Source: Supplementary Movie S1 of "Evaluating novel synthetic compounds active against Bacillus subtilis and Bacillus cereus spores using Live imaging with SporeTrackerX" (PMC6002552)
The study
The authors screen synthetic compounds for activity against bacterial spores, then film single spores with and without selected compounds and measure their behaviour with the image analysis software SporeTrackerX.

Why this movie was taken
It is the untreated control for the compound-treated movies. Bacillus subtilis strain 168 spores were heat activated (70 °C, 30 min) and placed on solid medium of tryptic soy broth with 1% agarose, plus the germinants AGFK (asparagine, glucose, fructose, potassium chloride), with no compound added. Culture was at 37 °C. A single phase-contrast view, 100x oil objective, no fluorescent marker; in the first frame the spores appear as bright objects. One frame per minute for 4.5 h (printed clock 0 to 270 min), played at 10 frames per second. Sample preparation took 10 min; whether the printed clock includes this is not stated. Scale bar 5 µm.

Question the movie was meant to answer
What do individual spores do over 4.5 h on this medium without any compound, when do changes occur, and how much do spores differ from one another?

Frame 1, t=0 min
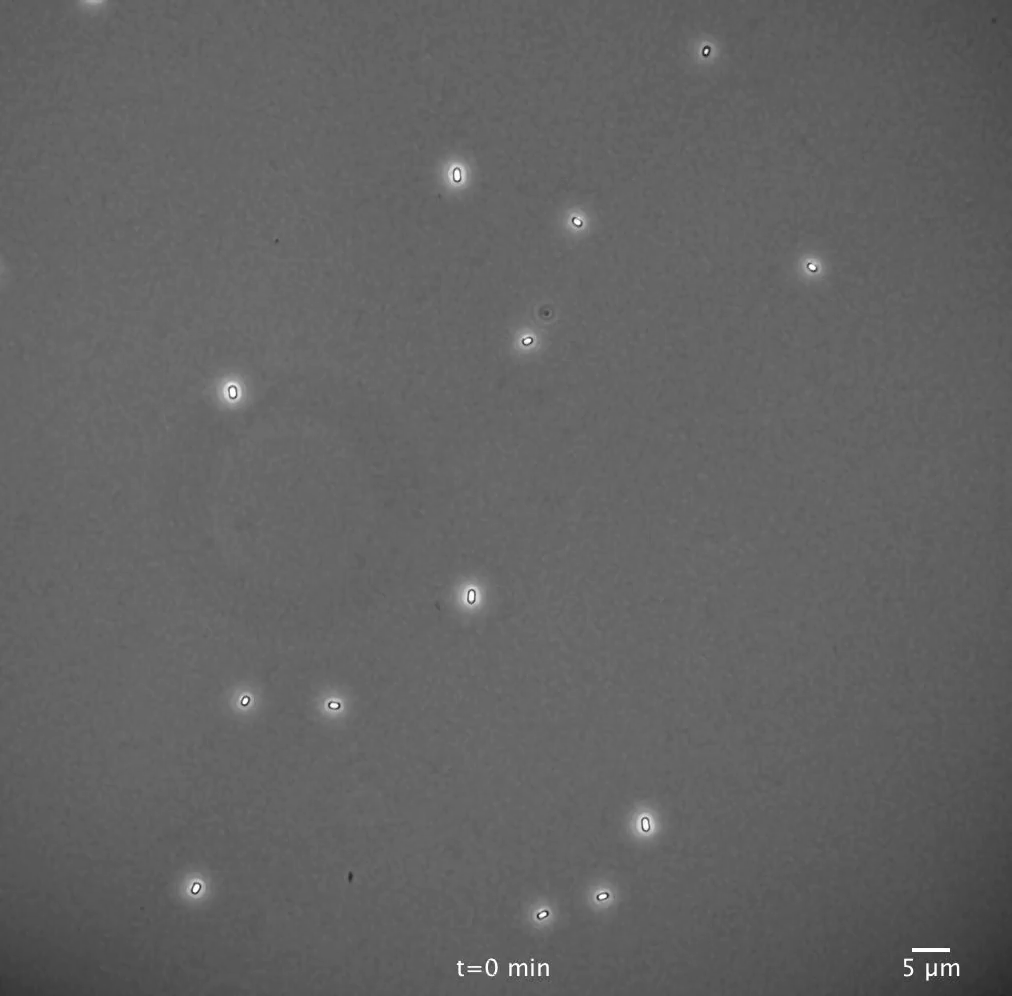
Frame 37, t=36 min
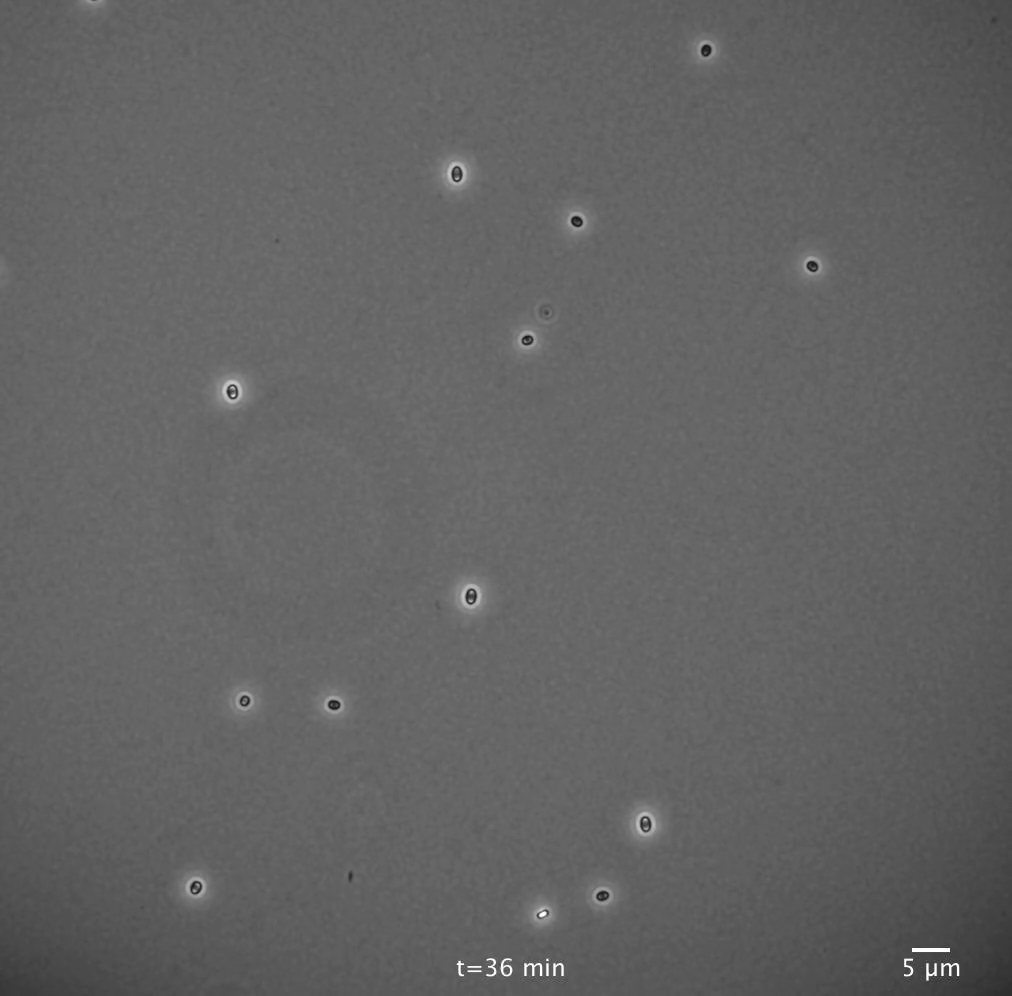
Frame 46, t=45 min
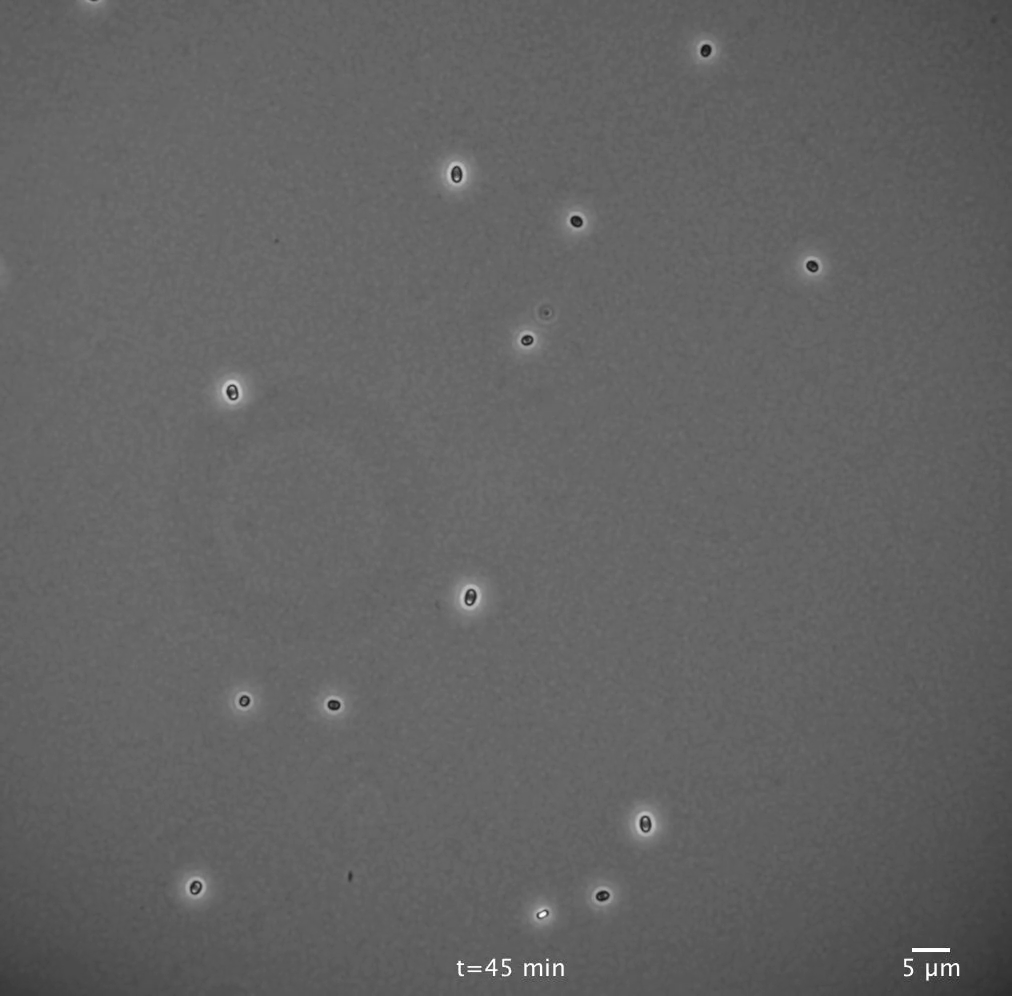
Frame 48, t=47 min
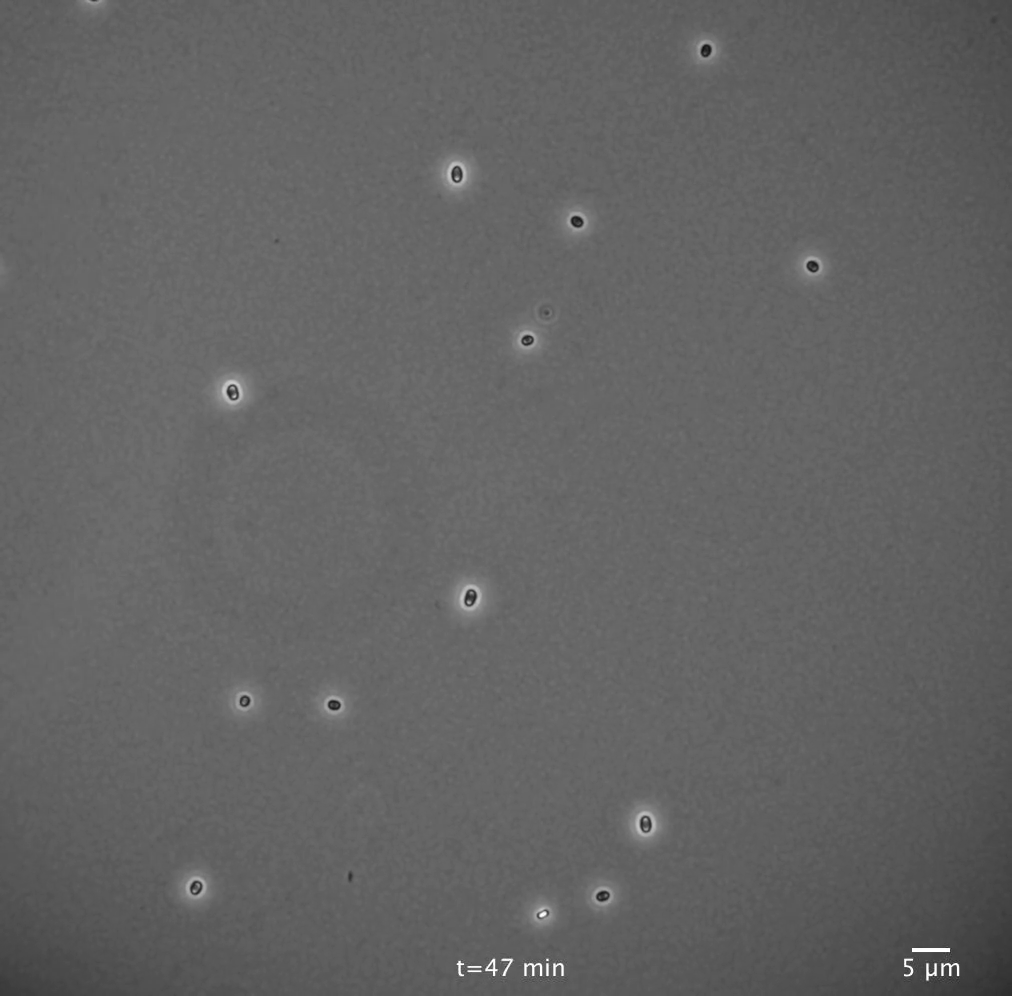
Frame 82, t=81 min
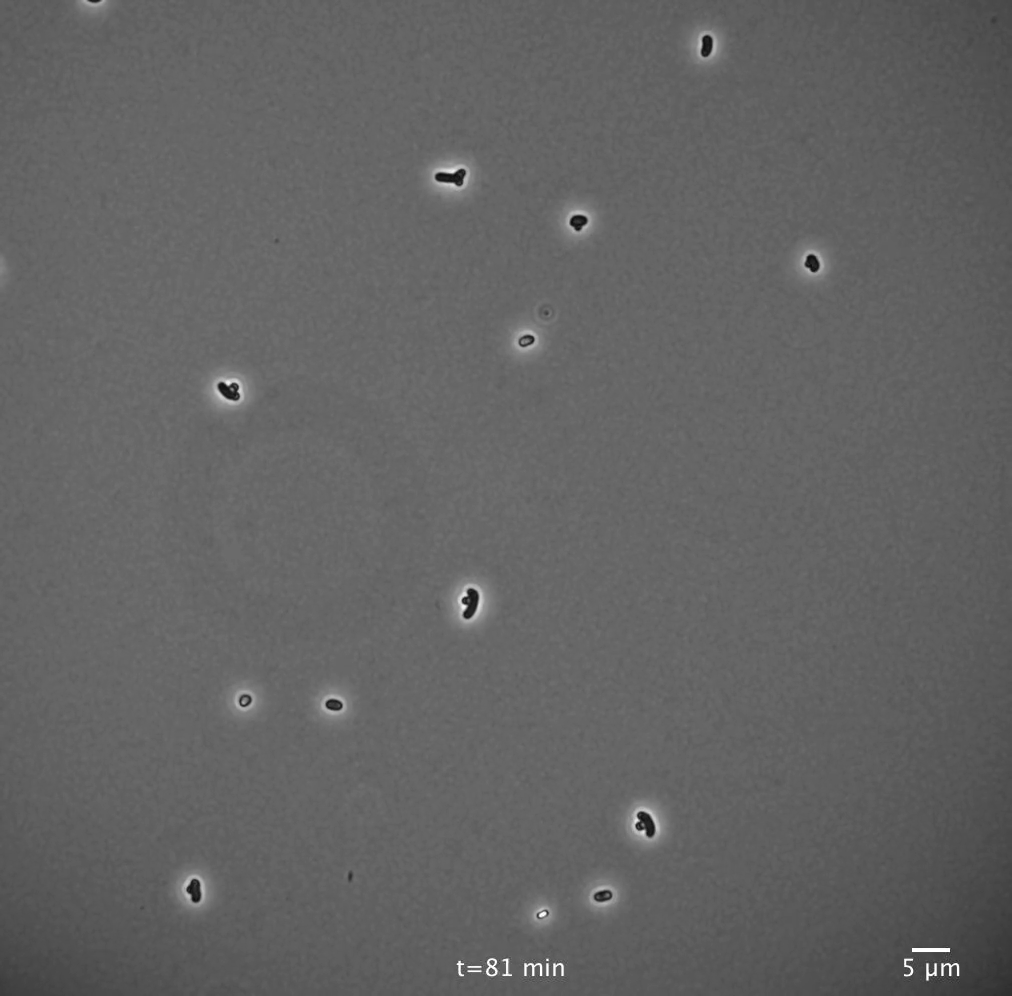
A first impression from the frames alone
Order of rehydration and order of outgrowth are uncoupled, possibly reversed, between plump and small spores. Seen: by about 7 min most cells already dark or dimming are small. Three plump ones are still bright then and remain partly bright near 15 min, yet plump cells deform and break out first, from about 55-61 min. The small upper-right spore, already dimming at 0 min, is still compact at 61 min. The dark-to-outgrowth pause is therefore roughly 40 min in some plump spores and nearer 70 min or more in some small ones. Established: ripening depends on stored protein, RNA and energy. Inference: a property linked to size may set ripening time independently of receptor-triggered germination, so germination time would not predict outgrowth. Sample is 12 cells.

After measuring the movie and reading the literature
Big spores pause less between darkening and outgrowth
In one untreated movie all five large Bacillus subtilis spores spent less time between turning dark and swelling than all seven small ones, but germination and outgrowth order were not reversed, and earlier darkening still went with earlier outgrowth at a given size.

A waking spore first takes in water and turns from bright to dark; after a quiet pause it swells, sheds its coat and grows out. The first reader thought plump spores darkened late but grew out early, so that the two orders were uncoupled or reversed. What could not be tested comes first: there is no second untreated movie and no reporter of stored molecules or DNA, so the cause is open.

I tracked 13 spores in the untreated movie; 12 germinated. Five are distinctly large, in frame-1 bright area and in length and width once dark. The pause from dark to 1.6-fold area lasts 48-53 min in all five and 61-92 min in all seven small ones, and the classes also separate at 1.3, 2 and 3-fold.

The rest of the observation is weaker. Later darkening of large spores is not significant (p=0.14), with exceptions on both sides. Coats open first in the large, about 62-72 min, against 74 min or later in six of seven small spores, one being unreadable. Yet first swelling does not favour the large: the earliest spore to swell is small, and size does not predict the time to 1.3-fold area.

In the three treated movies, all six large spores have pauses below their small-spore median at 1.3 to 2-fold, and five of six at 3-fold. They are not controls, and their large spores show no clear early coat opening.

The orders are not reversed. The raw link between darkening and outgrowth in the control is weak and changes sign with the threshold. Holding size constant, it is positive at every printed threshold (pooled 0.45-0.56, p 0.002 or less), but close to absent in the C1 movie. The paper plots 141 untreated spores at r=0.36 and calls this no correlation; those numbers give p about 1e-5. I infer that size partly hides the link.

Against a general size law: with darkening time held constant, the control alone misses significance at 1.3 and 1.6-fold, and the small spores taken alone are significant only at later growth stages. The large spores may be a separate class, such as two-chromosome spores. Tilt is unlikely, as they are also wider, though by under a pixel.

Figures 3 and 5-8 do not use spore size. The nearest work opened links spore history to revival or compares strains. What may be new is the size-pause link among sibling spores, resting on 11 large spores, five of them untreated.

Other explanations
1) Independent or reversed stages (first reader; the paper's 'no correlation'). For: raw rho weak and sign-unstable in the control; near zero in C1. Against: partial correlation positive at all printed thresholds; paper's r=0.36, n=141 computes to p about 1e-5. About 12%. 
2) Separate class of large spores (two-chromosome, double) rather than a size law. For: gap in size, weak trend inside the control small class. Against: trends among small spores in C1 and C4 (about -0.56 to -0.60 at 2x). Not excluded, about 35%; compatible with the main claim. 
3) Tilt or focus mimics size. Against: large are wider as well as longer (10.75 vs 9.83 px) and small ones look oblong. But the width gap is under one pixel and halos blur it. About 7%. 
4) Pause contains dark time with a minus sign, so late-darkening large spores in the control would show short pauses if swelling ran on a common clock. For: control at 1.3x looks like this. Against: in treated movies large spores do not darken later in general, yet pauses are shorter; size vs outgrowth time itself is negative (rho -0.44, p=0.0015). About 15% as the full account of the control. 
5) Preparation time of 10 min censors spores already dark: one spore, and correcting it would lengthen a small-spore pause.

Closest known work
PMC6002552 (source, opened): the nearest result. Same spores; already tests germination vs burst and reports weak/no coupling. No size variable. 
PMC5754360 Mutlu 2018 (opened by keyword): early-formed spores germinate faster and grow out more often; spore history rather than size. 
PMC7352945 kinA (opened by keyword): larger-diameter, thicker-coated induced spores darken later (27 vs about 10 min) while dark-to-burst time equals uninduced mutant and is longer than wild type; compares strains, and does not show the shorter pause seen here. 
PMC3607599 Pandey 2013 (opened by keyword): single-spore stage times and heterogeneity; no size hit. 
PMC7784978, PMC7407067 (opened by keyword): no size result. 
Left as possibly new: the size-pause link among sibling spores, and that holding size constant strengthens the germination-outgrowth link. Searches of open abstracts found neither; paywalled work unchecked.

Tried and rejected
Automatic burst call (steepest drop in contour brightness) failed on some large spores (other1 253,780 at 49 min, other2 355,826 at 45; a check, contradicted by), so growth thresholds and unblinded reading by eye were used. Brightness as size proxy: saturated. other2 432,176 excluded for attached debris. 'Large spores darken later' as a rule: rejected. 'Large spores swell first': rejected at 1.3x. A continuous size law within small control spores: not supported. Early coat opening in treated movies: rejected.

